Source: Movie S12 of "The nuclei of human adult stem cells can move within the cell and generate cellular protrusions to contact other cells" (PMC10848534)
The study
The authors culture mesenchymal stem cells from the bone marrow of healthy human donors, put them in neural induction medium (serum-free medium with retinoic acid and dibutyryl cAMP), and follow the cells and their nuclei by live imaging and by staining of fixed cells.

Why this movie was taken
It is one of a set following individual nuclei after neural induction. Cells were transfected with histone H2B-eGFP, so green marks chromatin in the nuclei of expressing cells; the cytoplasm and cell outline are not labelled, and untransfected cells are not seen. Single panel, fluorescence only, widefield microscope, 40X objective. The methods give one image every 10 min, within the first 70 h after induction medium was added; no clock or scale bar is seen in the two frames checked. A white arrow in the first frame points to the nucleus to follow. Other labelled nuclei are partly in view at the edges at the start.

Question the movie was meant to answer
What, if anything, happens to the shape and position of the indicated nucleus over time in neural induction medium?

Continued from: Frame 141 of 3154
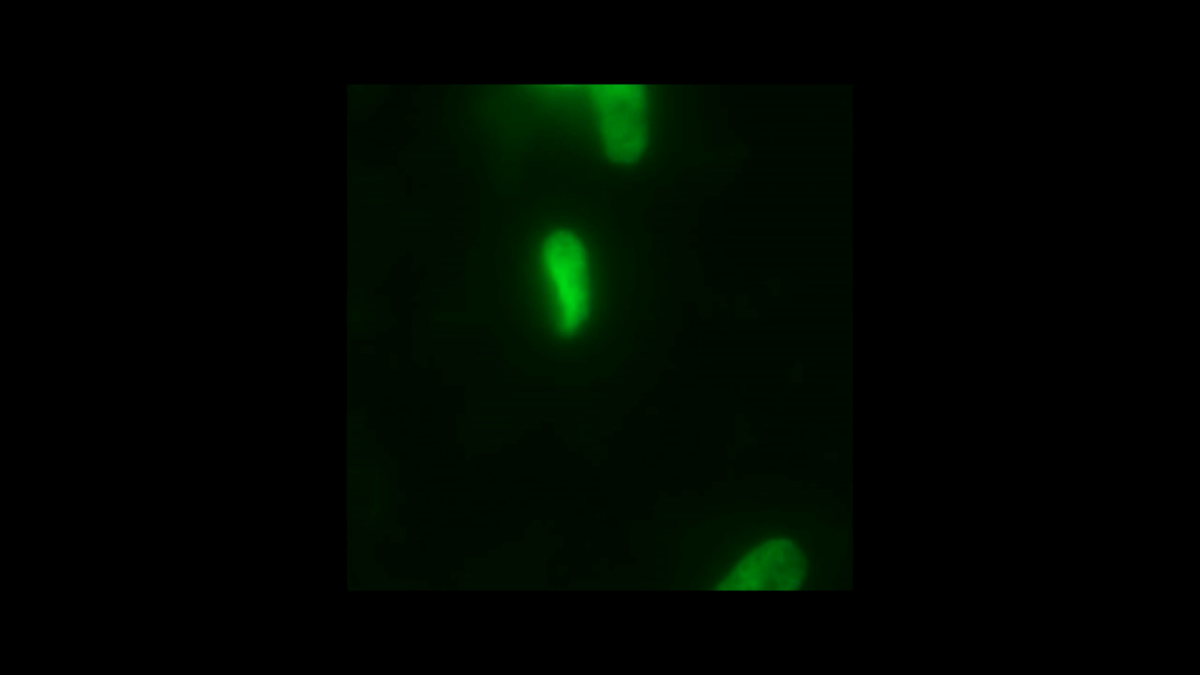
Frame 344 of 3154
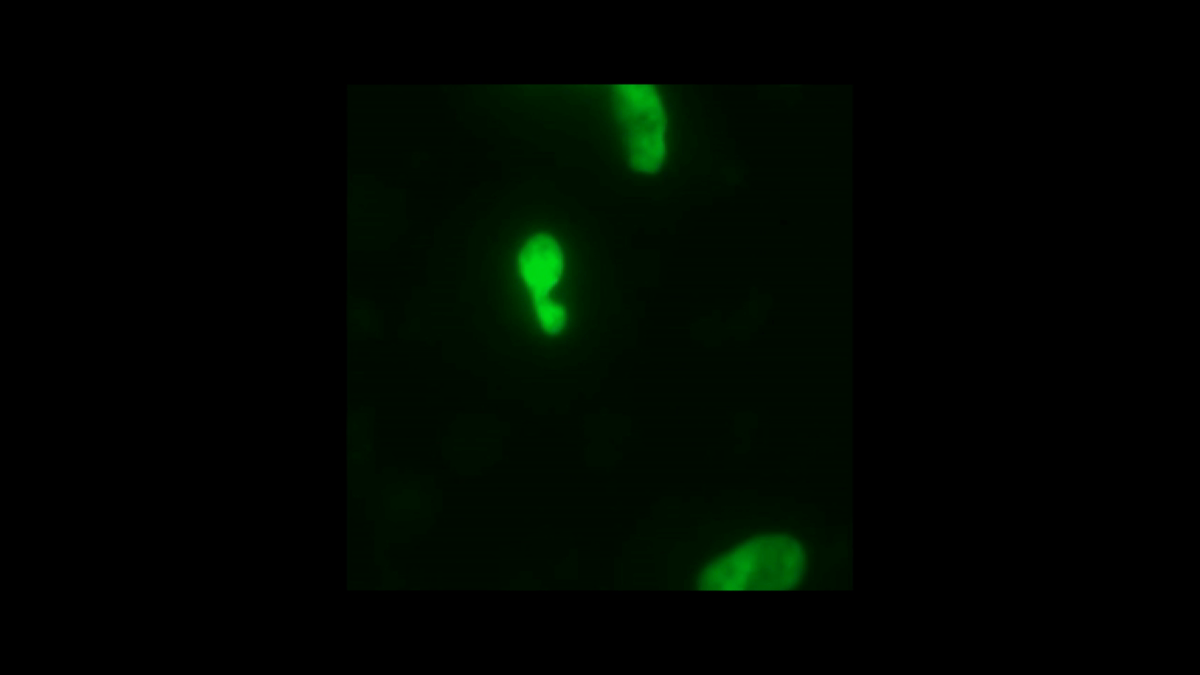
The marked cell is now pinching its interphase nucleus into two unequal lobes joined by a chromatin-filled neck. The taper first evens into a narrower rod; then a notch opens on the flank that had bulged, opposite the old hollow, and deepens steadily until the neck is roughly a third as wide as the larger lobe. That lobe, facing the rod, rounds up, while overall length holds. The one-sided notch suggests a local indenter, perhaps an actomyosin or microtubule bundle, pushing in the lamina. The brighter lobes probably reflect thicker or more compact chromatin. No chromosomes condense and the lobes stay joined, so this is neither mitosis nor completed nuclear division. At 10 min per image, the whole interval probably spans about 5 h, with most notch deepening over 2-3 h.

The saturated body returns and lingers against the rod before leaving view, so my fluid-carried interpretation is weakened; intermittent attachment or crawling fits better. The rod curves slightly and shifts sideways.

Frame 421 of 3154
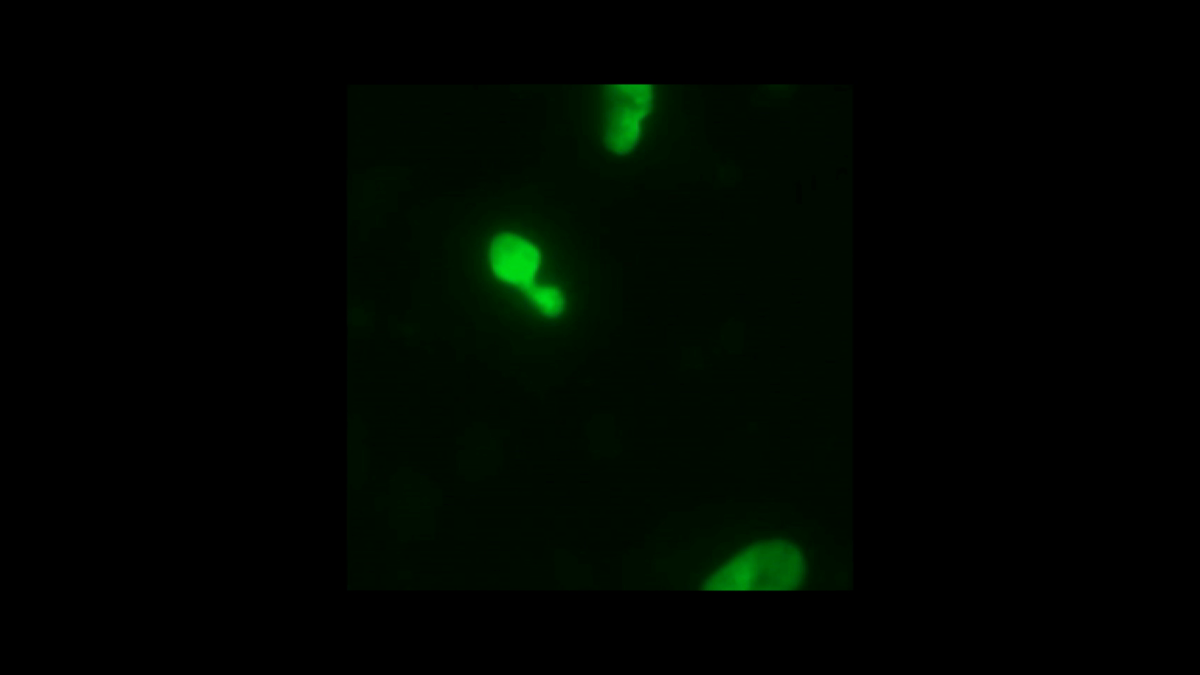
The marked cell is swinging the large lobe of its interphase nucleus around the small one while keeping them joined by a thin chromatin-filled neck. The axis turns by about 30 degrees over roughly 2 h, gradually at first, then in a quicker step at the end. The nucleus opposite hardly moves sideways, so drift cannot explain this.

The large lobe broadens and the small one rounds into a bud, but the distance between them barely changes, so the lobes are not being pulled apart. The flank facing the old notch now curves inward too, weakening my one-sided indenter: an encircling actomyosin or microtubule constriction is now equally plausible, with motors or cytoplasmic flow turning the large lobe about that point. Neither is labelled. The chromatin shows no mitotic condensation, and nuclear division is not completed.

The rod slides partly out of view and gains a sharp notch late on, so a second cell is indenting its nucleus. Glare beside it, probably from the saturated body, returns briefly and fades before that notch deepens.

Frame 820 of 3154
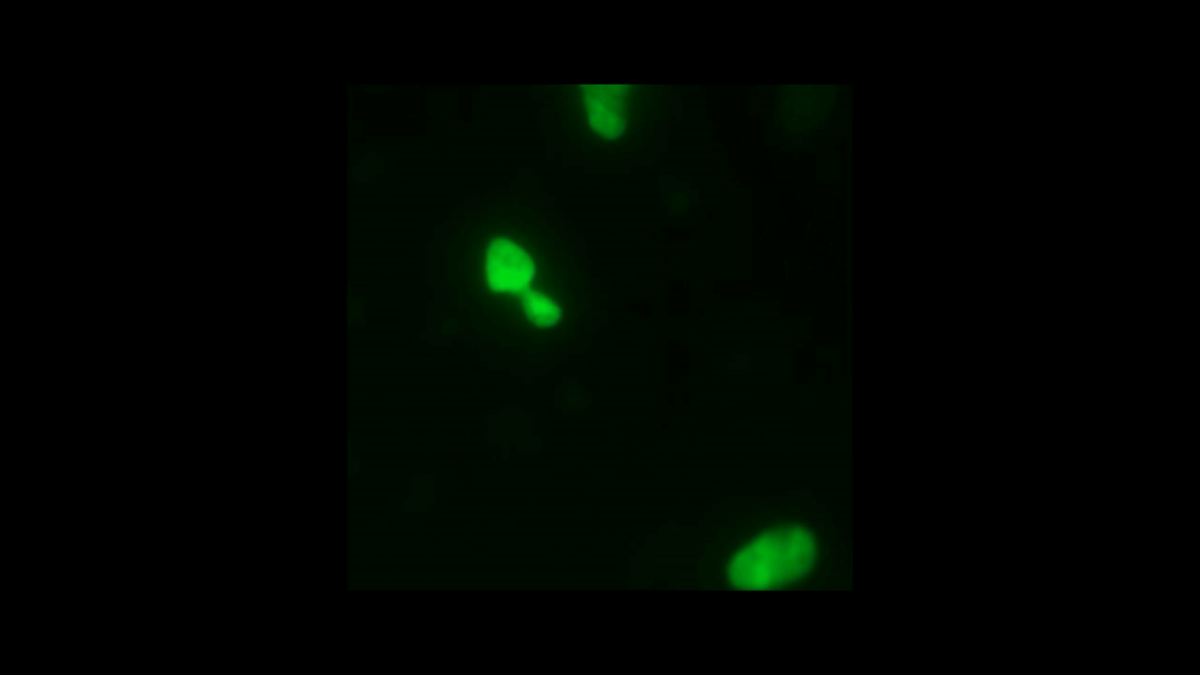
The marked cell is holding its interphase nucleus in two connected lobes for roughly 9 h while still reshaping both. The small lobe first swings outward by about 15 degrees, then returns to about its starting angle, yet the lobes stay about as far apart. The neck dims midway and is clearer again at the end, so the constriction is not progressing steadily toward separation; widefield blur hides its exact width.

The large lobe narrows and becomes angular, with a flattened face beside the neck, then partly rebroadens. The small lobe swells and lengthens toward the neck. Chromatin and nucleoplasm may be passing through the neck, but tilting or flattening could also alter these areas. A sustained cytoskeletal band probably maintains the waist while other forces turn the lobes, although a stabilised lamina fold remains possible. Chromatin looks mottled, not mitotically condensed.

The rod-shaped neighbour loses its notch within about 2.5 h, showing that its indentation was reversible. The nucleus opposite moves farther into view while the marked nucleus shifts slightly the other way, so their motions are partly independent.

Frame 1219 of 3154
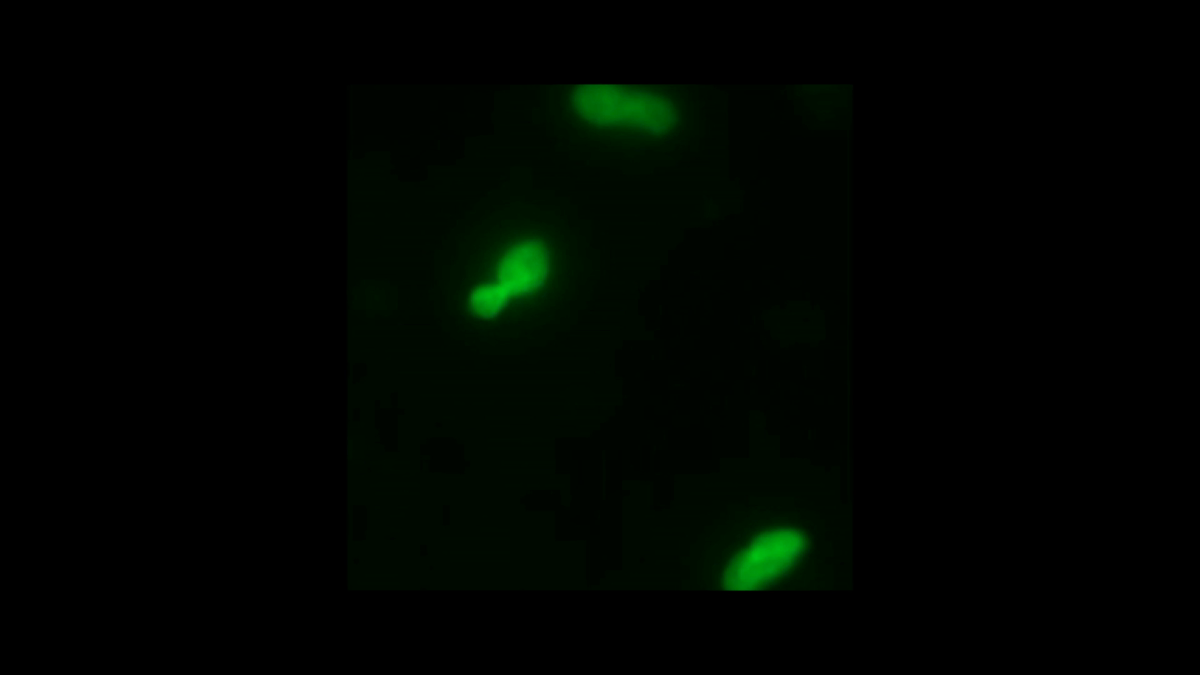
The marked cell turns its two-lobed interphase nucleus by almost 90 degrees without separating the lobes. Little turns at first; most of the swing takes about 3 h, as the small lobe sweeps past the large lobe, which moves much less. The nearby rod and the opposite nucleus turn the other way, so field rotation cannot explain this.

The small lobe brightens, blurs and crowds the large one midway, so it probably tips or rises out of focus as it passes. Microtubule motors such as dynein turn nuclei in other cells; here they, or actomyosin flow, remain guesses. The waist survives the turn, so any constricting band probably turns with the nucleus; this makes a stabilised lamina fold more plausible than before. The neck ends somewhat broader and the lobes slightly closer, which argues against progress toward division, though blur may widen it. Mitotic condensation remains absent.

The rod develops a shallow waist, while the opposite nucleus narrows and gains a lengthwise ridge, so those cells reshape their nuclei too.

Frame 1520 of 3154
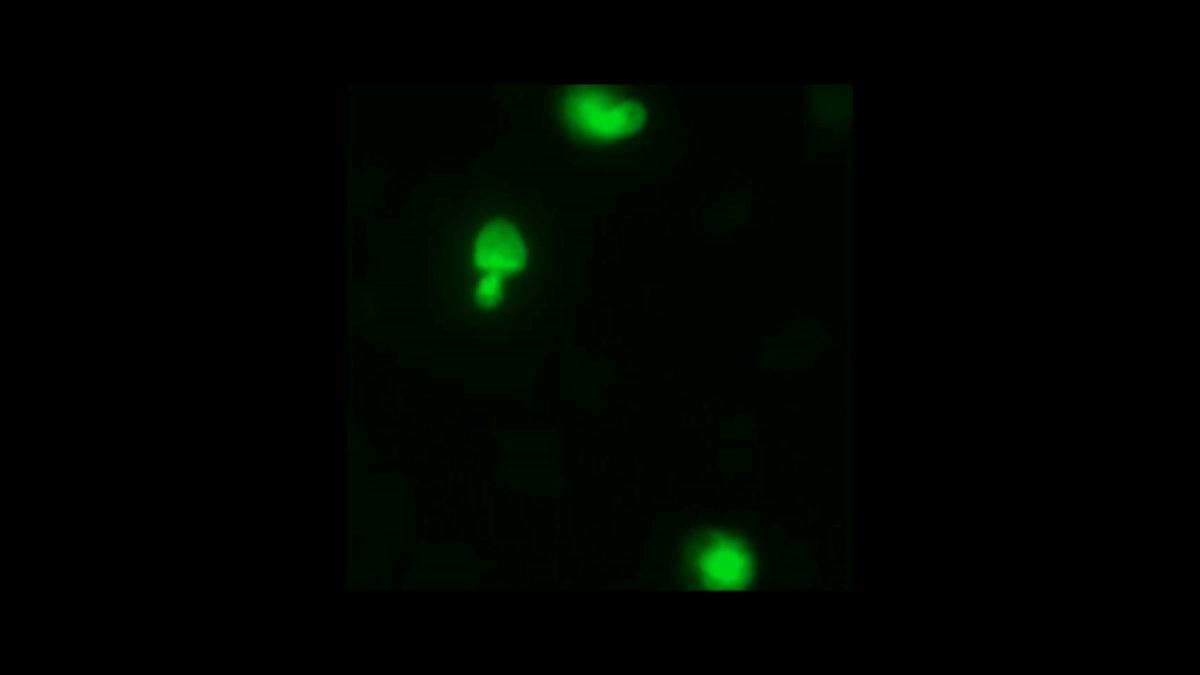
The marked cell pulls on its two-lobed interphase nucleus and then turns it, without separating the lobes. The neck first stretches as the small lobe narrows. About midway through these roughly 7 h, the large lobe becomes a cap with a flat, bright base facing the neck. The small lobe then swings beneath it, with most of the roughly 30-degree turn coming late, and ends closer to the cap. The bright base probably reflects folded lamina or thicker chromatin where a constricting band presses, though tilt could mimic it. Because the neck shortens again, its stretching was not steady progress toward division.

The opposite nucleus broadens into an oval, then itself condenses: within about half an hour its chromatin turns coarse and patchy and its projected area falls by over a third, leaving a compact, saturated body with a dimmer side bulge. No chromosome sets separate in the nearly 3 h that follow, so normal mitosis is unlikely. In another induced cell of this study, seen in phase contrast, the nucleus roughly halved its area as the cell rounded up and then stayed intact; rounding or early death could therefore explain this one. The rod later becomes a bright, hazy lobe hooked to a sharper one, probably through bending and partial lifting.

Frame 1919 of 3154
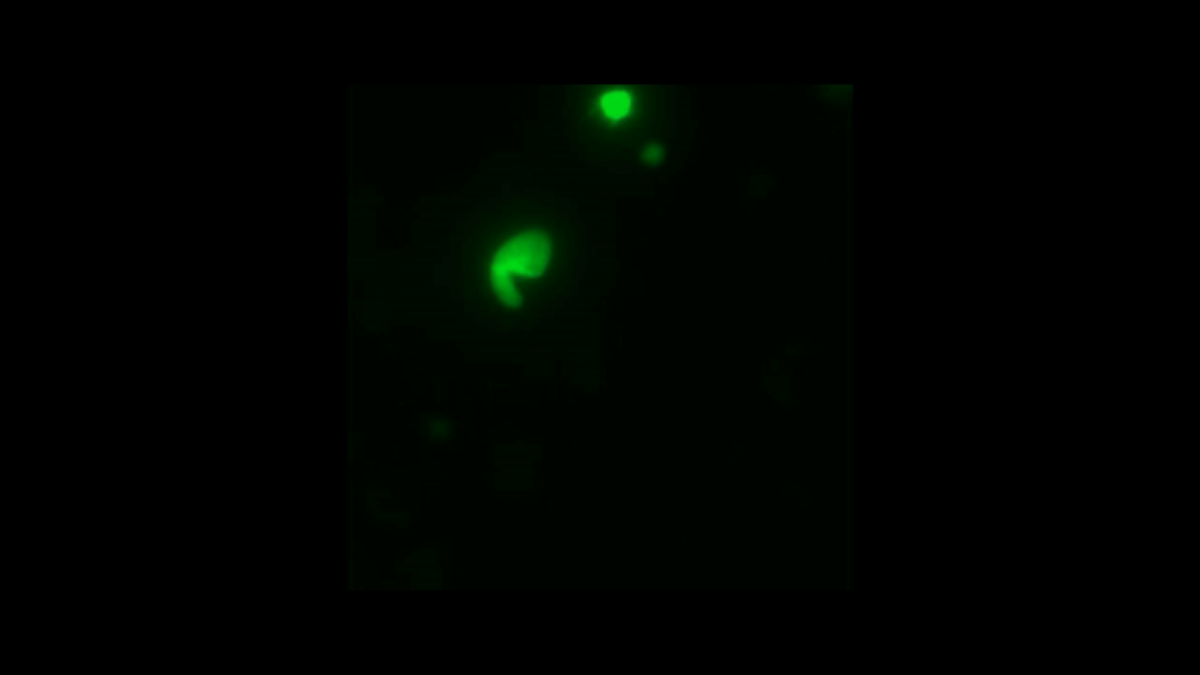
The marked cell is turning its nucleus's narrow waist into a broad, one-sided fold, so the lobes become more continuous rather than separating. The nucleus first swings by about 25-30 degrees and back. Then, within about 1.5 h, the small lobe lengthens into a hook joined along one edge of the large lobe. The outer flank smooths into a continuous curve, leaving a deep cleft on the inner side.

Over the remaining 4-5 h of this roughly 9 h interval the cleft narrows and reopens as the large lobe tilts. Loss of the outer indentation weakens my persistent encircling band: it has probably slackened or slipped, leaving a crease bent by local cytoskeletal load, though rolling could hide part of the neck. The bright cleft border fits folded lamina or thicker chromatin. Mitotic condensation remains absent.

The rod sharpens into one bent nucleus, then condenses over about an hour much as the opposite nucleus did: its chromatin turns coarse and bright, and it shrinks into the round, saturated body that stays there. Part of it is out of view, but each image leads into the next, so this is probably its own nucleus compacting as the cell rounds or dies. The opposite cell's compact body blurs and is gone within about 40 min, probably detaching. Near the end a hazy, rounded cell passes far from the marked nucleus, and small dim bodies, perhaps debris, appear beside the rod's remnant.

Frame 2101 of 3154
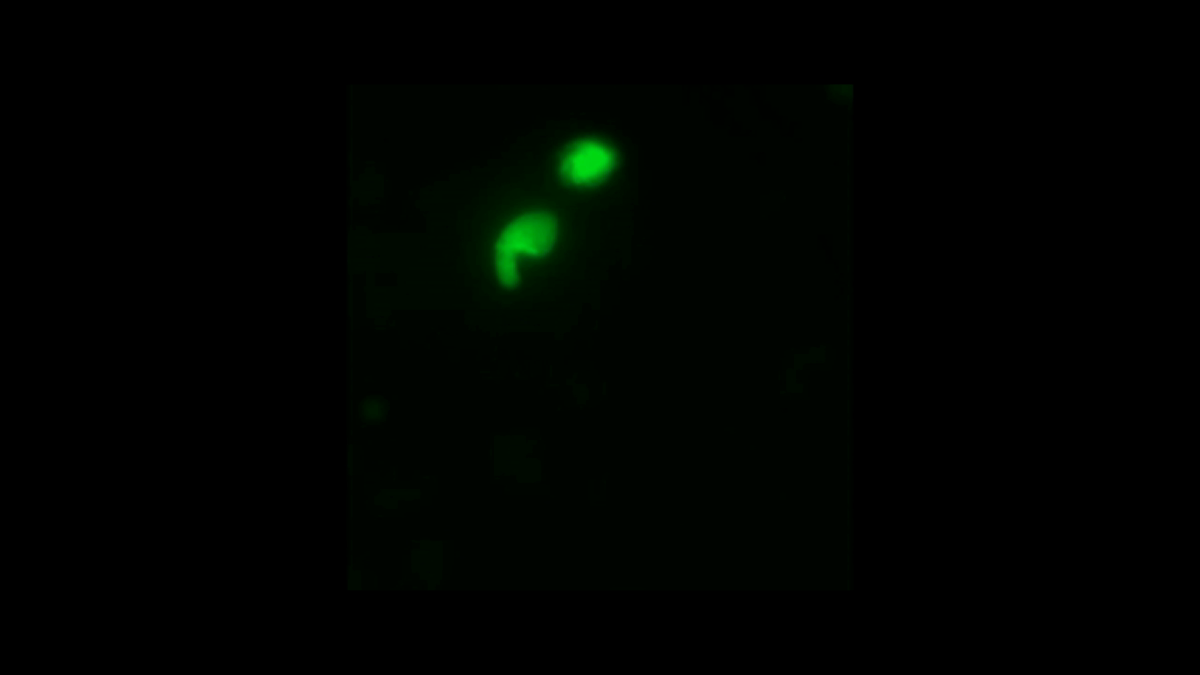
The marked cell keeps its interphase nucleus folded into a hook for about 4 h while flexing it at the hinge. The outer bend first sharpens to a point where the lobes meet, briefly with a small step beneath it, then rounds again. Late on, the large lobe tips sideways and partly back, while the small lobe swings outward and opens the cleft. The persistent hinge and bright cleft border fit a stabilised lamina crease, with cytoskeletal load probably bending the lobes around it, although tilt could mimic some flexing. The lobes stay broadly joined, and the chromatin is neither mitotically condensed nor fragmented.

The saturated neighbour, the rod's condensed nucleus, lingers and then advances toward the marked nucleus by about three-quarters of the latter's present length over 2-3 h, enlarging on the way. It ends as a lumpy bright core with a dimmer margin. Its gradual, jittery approach argues against a freely floating cell, but cannot tell crawling from being pulled or a living cell from a dying one; partial defocus or blebbing could give the dim margin. The marked nucleus has not visibly been indented by it.

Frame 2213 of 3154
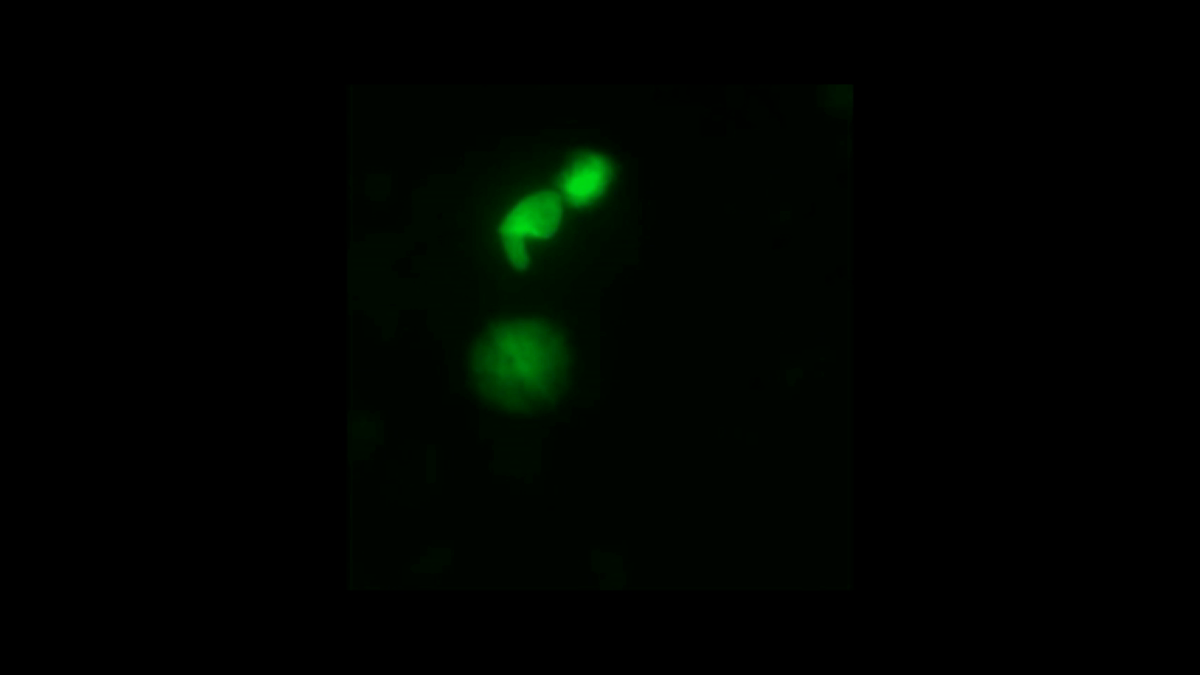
The marked cell carries its hooked interphase nucleus toward the saturated neighbour, which approaches in turn. After a slight initial separation, their opposite shifts, each roughly a fifth to a quarter of the marked nucleus's length, nearly close the gap over about 2.5 h, so stage drift cannot explain it. The neighbour also turns its long axis steeper, consistent with an active or weakly attached cell.

The hinge sharpens into a lasting point early, and the small lobe swings back beneath the large one by about 20 degrees, reversing its earlier outward swing. This happens before the neighbour is close, so cytoskeletal load bending a persistent lamina crease is likelier than direct pressure. The small lobe dims late, probably by tilting or thinning. The lobes stay joined, without mitotic condensation or fragmentation.

A broad, hazy labelled body appears abruptly at the end beyond the small lobe. It is probably a rounded, loosely attached cell above focus, not a product of the still-intact marked nucleus.

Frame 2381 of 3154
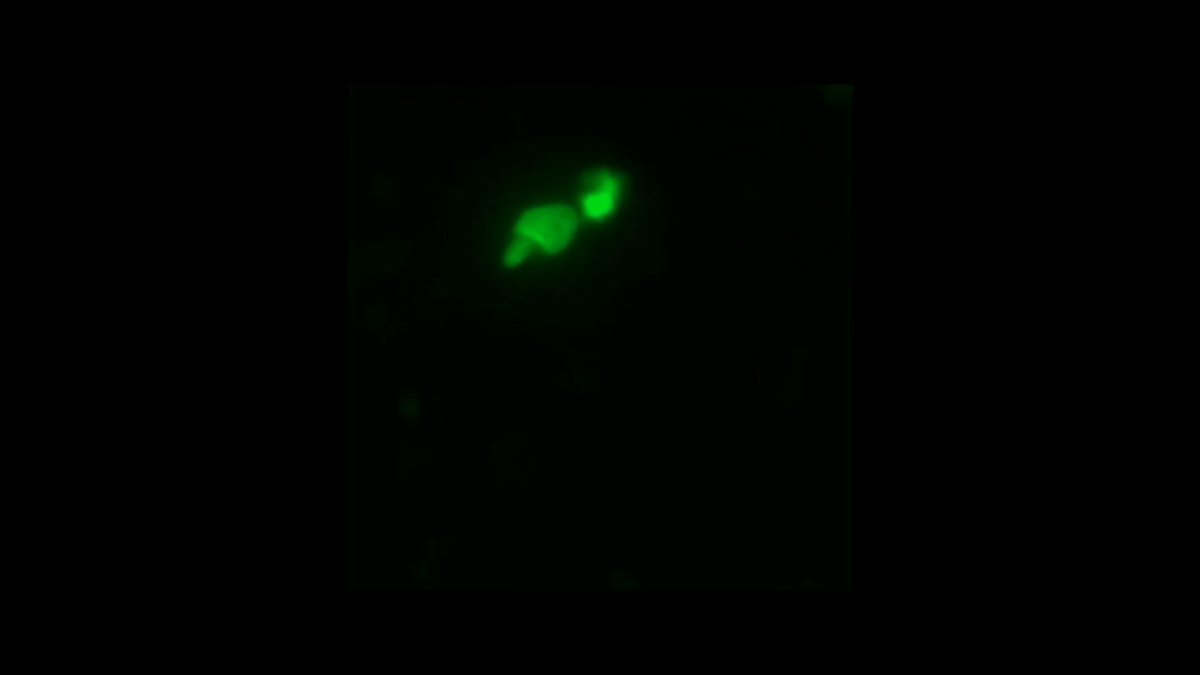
The marked cell is opening its hooked interphase nucleus into a broad body with a narrow tail. For roughly 2.5 h the hook only flexes; then the small lobe shortens and, mostly within about 40 min, swings outward by some 60 degrees before lengthening again. The pointed hinge that I called lasting disappears, while a bright crease still borders the large lobe and a shoulder returns on the outer flank. This reversal fits cytoskeletal load bending a flexible neck across a persistent lamina fold, though rolling could contribute. The lobes stay joined, with neither mitotic condensation nor fragmentation, so nuclear division has not progressed.

The saturated neighbour meets or overlaps the large lobe, blurs, then sharpens into a compact core with a dim, hooked margin before a gap reopens. It leaves no clear dent, and the swing happens at the opposite pole, so direct pushing is unlikely. Both nuclei end shifted the same way, probably partly by drift. The hazy body is gone within about 40 min, supporting a loosely attached or floating cell.

